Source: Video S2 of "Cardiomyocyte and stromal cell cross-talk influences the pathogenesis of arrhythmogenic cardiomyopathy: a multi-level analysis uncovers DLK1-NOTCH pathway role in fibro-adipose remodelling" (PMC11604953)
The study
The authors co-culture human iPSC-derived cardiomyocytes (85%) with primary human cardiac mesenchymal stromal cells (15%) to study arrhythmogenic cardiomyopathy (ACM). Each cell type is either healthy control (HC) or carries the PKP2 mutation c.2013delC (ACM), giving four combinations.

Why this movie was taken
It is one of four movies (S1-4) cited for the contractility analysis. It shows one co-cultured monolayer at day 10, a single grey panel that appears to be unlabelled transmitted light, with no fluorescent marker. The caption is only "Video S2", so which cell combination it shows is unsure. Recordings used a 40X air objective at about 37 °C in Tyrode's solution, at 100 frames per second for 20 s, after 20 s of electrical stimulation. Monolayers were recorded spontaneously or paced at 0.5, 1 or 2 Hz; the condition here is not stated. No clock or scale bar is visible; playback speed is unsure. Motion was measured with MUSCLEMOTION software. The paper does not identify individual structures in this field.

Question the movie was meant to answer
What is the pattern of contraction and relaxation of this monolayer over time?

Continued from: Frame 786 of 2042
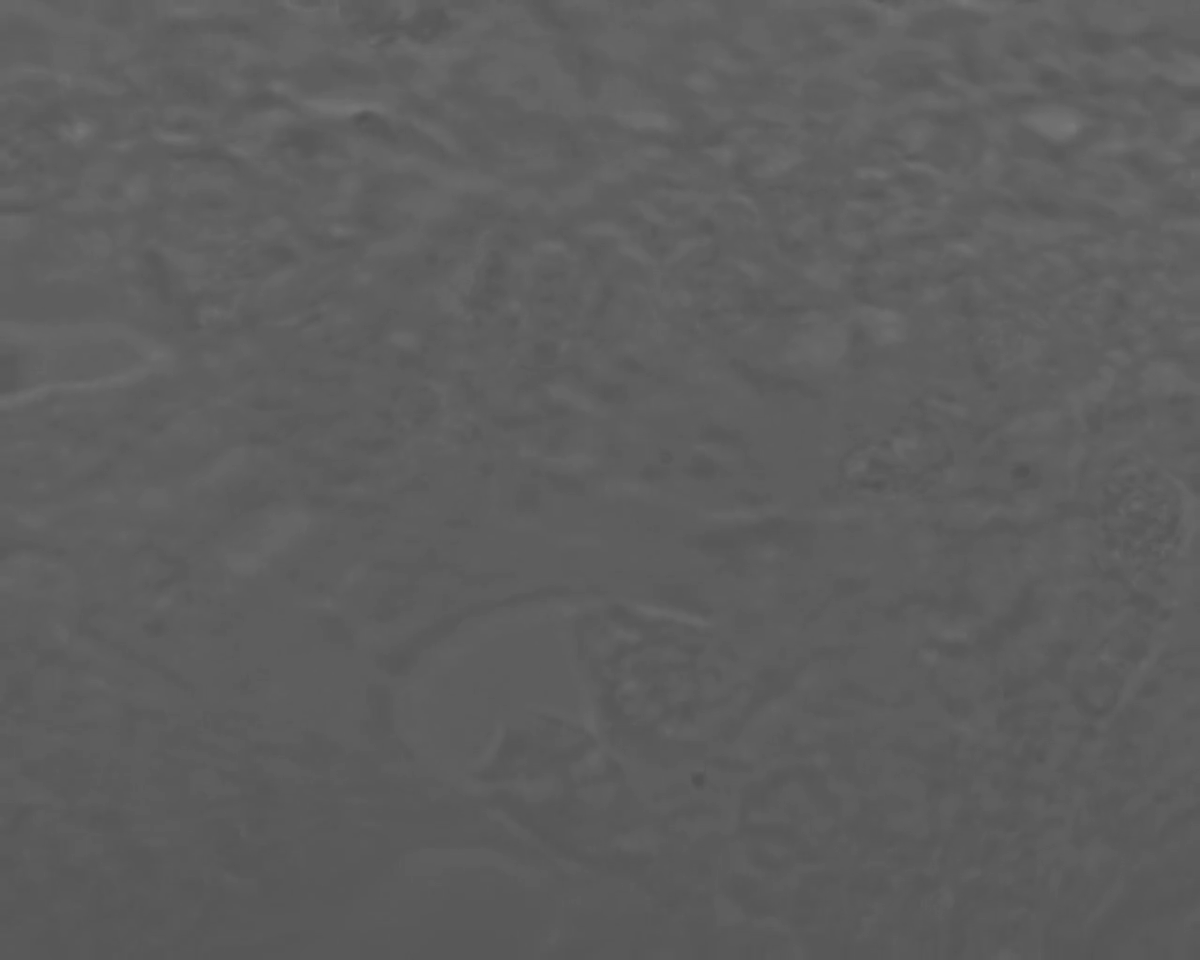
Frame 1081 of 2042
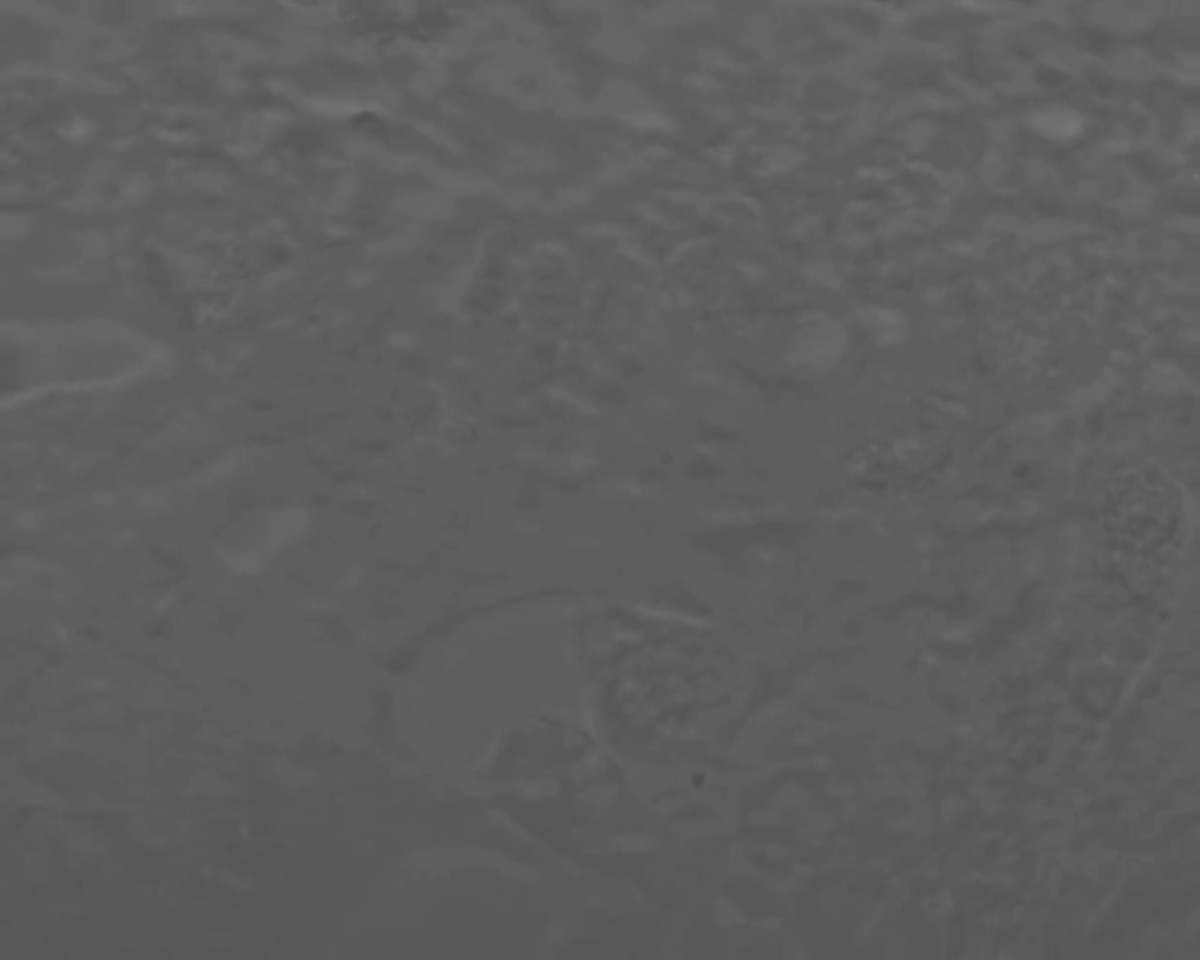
The sheet keeps its beat of about 1 s, with contractions starting near frames 866, 965 and 1065, and frame 1081 is caught late in shortening, at about 90% of the way to the peak. The excursion of the granular cells is the same size as in earlier beats, so the amount of force reaching this spot is steady from beat to beat.

The granular cells stay contracted until about frame 1000, are mostly relaxed by 1018, rest until about 1064, and are almost back by 1081. The main slides out and back take similar times, about 0.15 to 0.18 s, even though heart cells often shorten faster than they relax. The phases are still clear, because the sheet loses area on the return and because relaxation, not contraction, ends in a slow tail. Towing by neighbouring cells probably shapes the speed at this one place more than calcium removal alone does.

The openings and cells come back close to their frame 786 positions, so adhesions still hold, and the interval remains compatible with 1 Hz pacing.

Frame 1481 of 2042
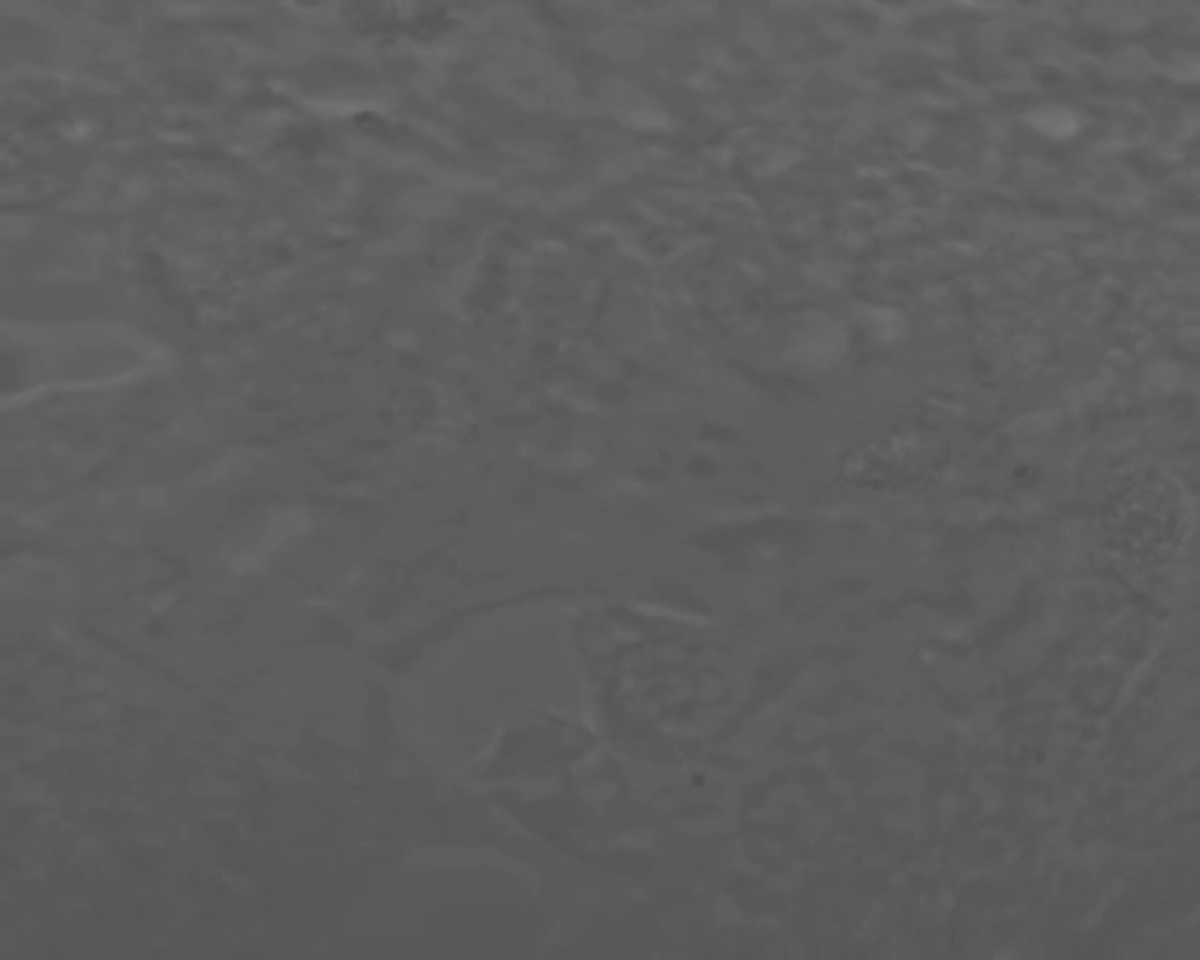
The monolayer keeps a steady beat through another 4 s, most likely because one source, either the stimulator or a very regular focus, keeps triggering it. Four contractions start near frames 1164, 1264, 1363 and 1463, with no missed or extra beat among them. At 10 ms per frame the spacing is about 0.995 s and varies by only a few milliseconds, which favours pacing at 1 Hz.

The outer granular cell leaves its contracted position near frame 1398, is mostly relaxed by 1416, settles slowly, and rests until about 1462; at 1481 it is again close to peak contraction. The rest of about 0.45 s outlasts the brief turn at the peak, and no small aftercontraction interrupts it, so there is no mechanical sign of calcium released between beats.

The cells and both openings keep their arrangement, so attachments show no gross failure; genotype remains unreadable.

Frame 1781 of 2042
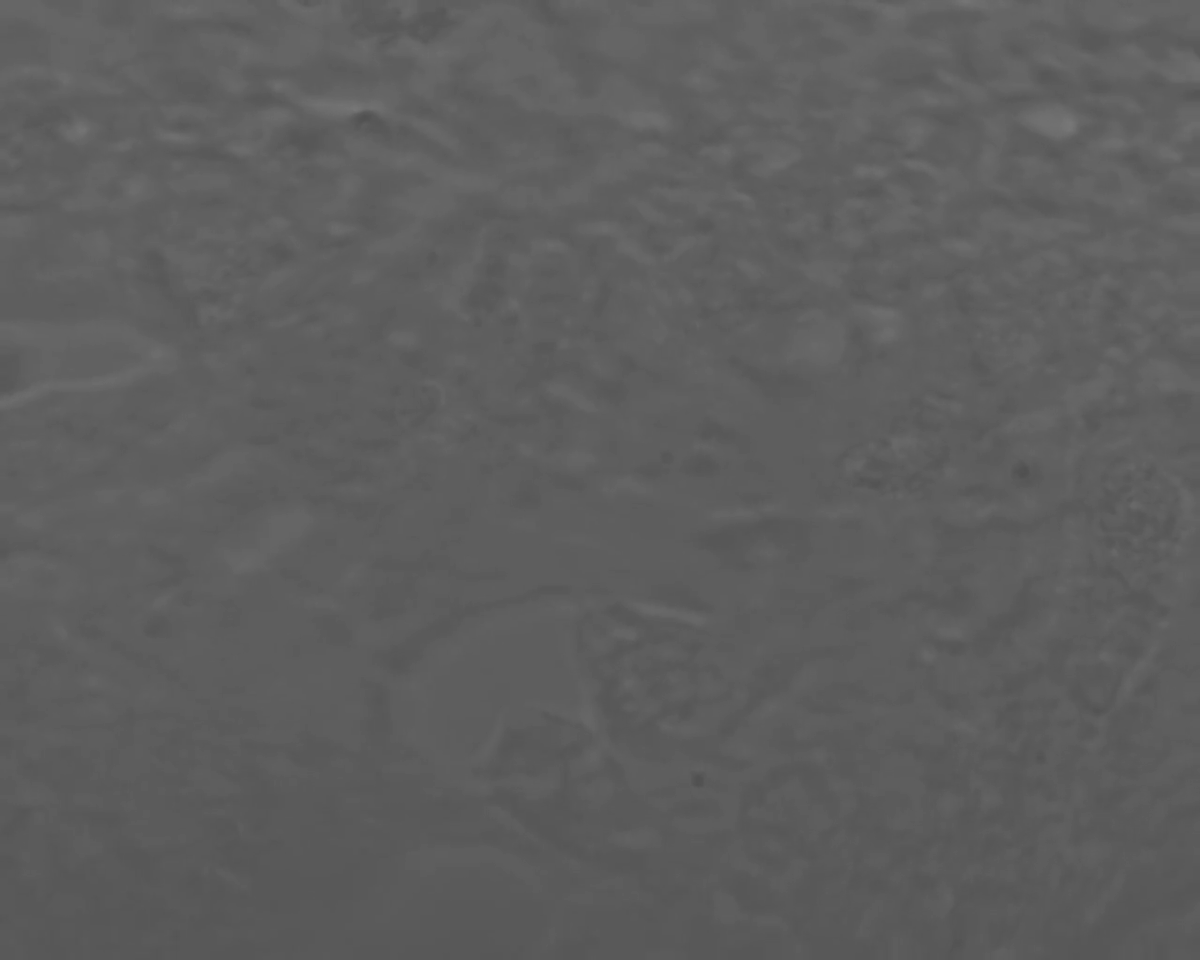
The sheet still beats about once a second after another 3 s, with contractions starting near frames 1563, 1662 and 1762, probably because the same stimulator or focus keeps driving it. The outer granular cell starts to relax just after frame 1693, is mostly relaxed by about 1717, rests until about 1761, and is almost fully contracted at 1781, while the dark speck near it stays fixed. Excursion size and rest length recur without visible change, so calcium release and removal probably remain balanced from beat to beat.

Each twitch, from the start of shortening to nearly complete relaxation, lasts roughly 0.5 to 0.55 s, plausible for iPSC-derived cardiomyocytes. The abrupt start, the gradual end and the loss of area during the return all mark this return as contraction.

The openings and neighbouring cells keep their arrangement, with no tearing or progressive shortening, so adhesion holds over this recording. That cannot distinguish healthy from PKP2-mutant cells.

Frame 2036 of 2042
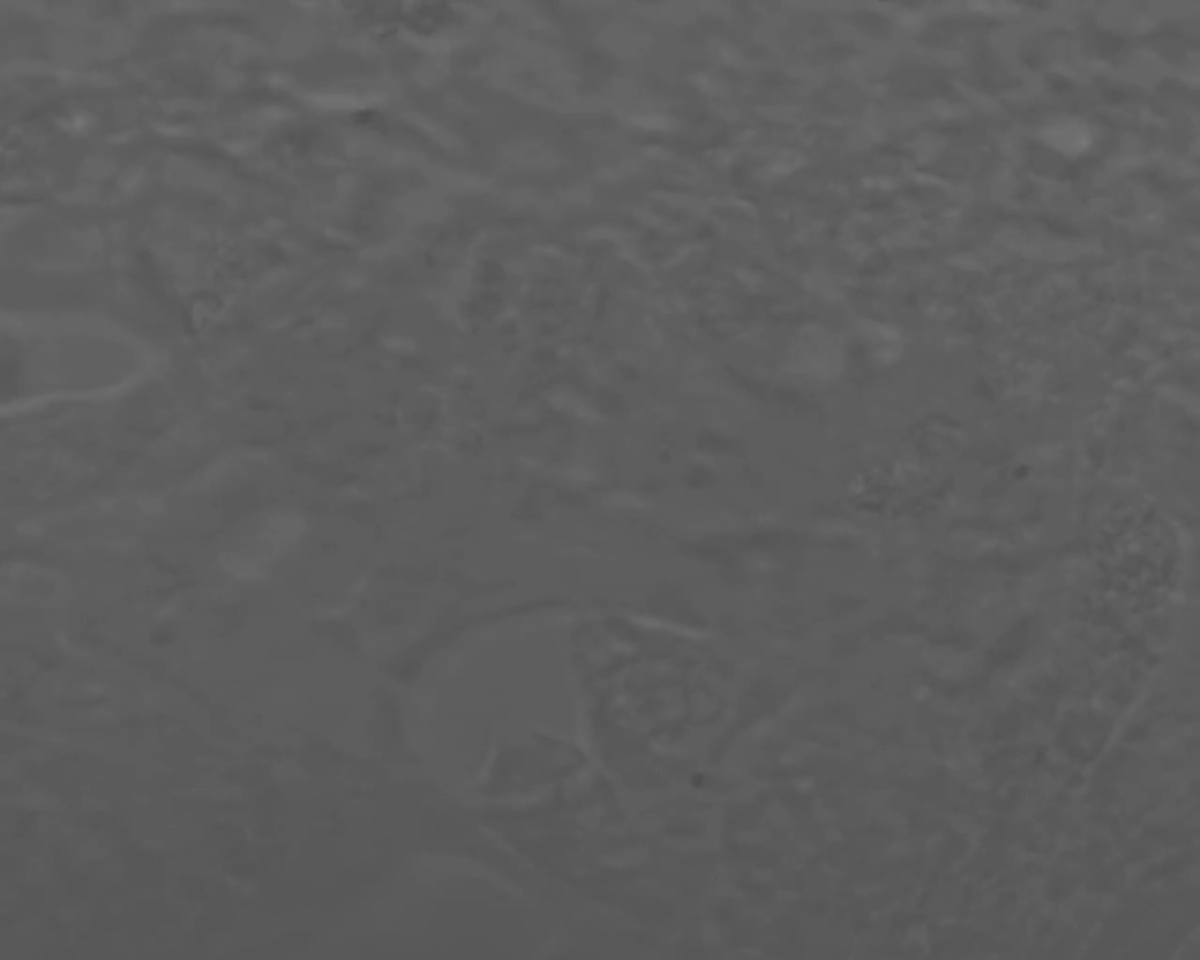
The sheet delivers its last complete beats and is caught at rest in diastole, so its different arrangement from frame 1781 is beat phase rather than lasting change. Contractions start near frames 1862 and 1961. In the last one the outer granular cell is still at rest at frame 1960, mostly contracted by 1973, near its peak at 1985-1989, and fully relaxed by about 2023, while the dark speck stays fixed. These starts fall on the same 1 s grid as before, as expected from one stimulator, or a very steady focus, driving the sheet near 1 Hz.

Shortening and the fast part of relaxation cover most of their distance in about 0.15 and 0.18 s, but relaxation ends in a slower tail, as the last calcium is cleared and elastic structures recoil. The narrow opening is shorter and wider at rest, so contraction stretches it lengthwise.

The whole layer now rests slightly to one side of where it rested at the start, by about a tenth of the outer cell's excursion. Because all tracked regions shift together and the twitch size is unchanged, this is more likely slow drift of the preparation than slip or shortening. Adhesions hold to the end; genotype remains unreadable.

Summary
Cardiomyocytes convert each action potential into a calcium rise and sarcomere shortening; cell junctions and matrix spread the pull, and calcium removal lets the sheet recoil. Over about 20 s, at 100 frames per second, this sheet completes 20 beats, 0.996 s apart, with a spread of only about 2 ms.

The recording opens near the peak of a contraction. The sheet relaxes over about frames 5-21, rests until 67, then contracts to a peak near 95, and repeats this every 99.6 frames. Frames 76, 486, 786, 1081, 1481 and 1781 are in contraction, frame 101 is just past its peak, and 2036 is rest. Rest and contraction can be told apart because the field loses about 3% of its area on contraction and regains it on relaxation, because shortening starts abruptly, and because relaxation ends in a slow tail.

The cells and openings keep their arrangement and the excursion stays constant to about 1%, with no tearing or cumulative shortening. A shift of the whole layer by about a tenth of the largest excursion is probably drift. Attachments hold, but calcium, voltage and genotype are not visible.

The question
The movie answers it for pattern, not for cause. The beats are uninterrupted, with no skipped beat, extra beat or visible aftercontraction. Each cycle has about 0.25 s of shortening, a similar time for most of the relaxation, and about 0.45 s of rest, the start of which holds the slow tail. Force cannot be read, as there is no calibration.

The regularity favours 1 Hz pacing. Videos S1 and S3 of the same study share the same mean interval of 99.6 frames, which a common stimulator would explain; a very steady spontaneous focus is less likely. Video S4 averages about 97 frames per main beat, less evenly, and adds a second twitch to most of its later cycles, so this sheet's clean diastole is not universal in the study. Because the cell combination of each movie is not stated, no effect of PKP2 can be inferred. In other work, PKP2 deficiency reduced contractility and desmosome assembly in iPSC-derived cardiomyocyte monolayers (PMC8828557).

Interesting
1. Neighbouring regions strain differently and peak at different times. Active regions lose about 5 to 6% of their area, while cells around the large opening are first stretched slightly; cells near the narrow opening reach their peak about 0.1 s after the granular cells, and that opening lengthens in contraction. Strong cells may stretch weaker or stromal regions. The unequal motion is clear, its cause is not. Strain mapping with troponin and stromal staining would test it.

2. Local relaxation is about as fast as contraction, and faster in some places, apart from its slow tail. Elastic recoil, or towing by cells outside the field, could explain this. Confidence is moderate for the speeds and low for the cause. Simultaneous calcium imaging and traction-force microscopy would separate these.

3. The coarse granular cells move with the sheet and persist throughout. They could be lipid-laden stromal cells, since ACM cardiac stromal cells accumulate more lipid droplets than controls in adipogenic culture (PMC10533531), or vacuolated or dying cells. Their identity is a guess. Lipid dye, troponin, stromal markers and a viability stain, compared across the four combinations, would decide it.

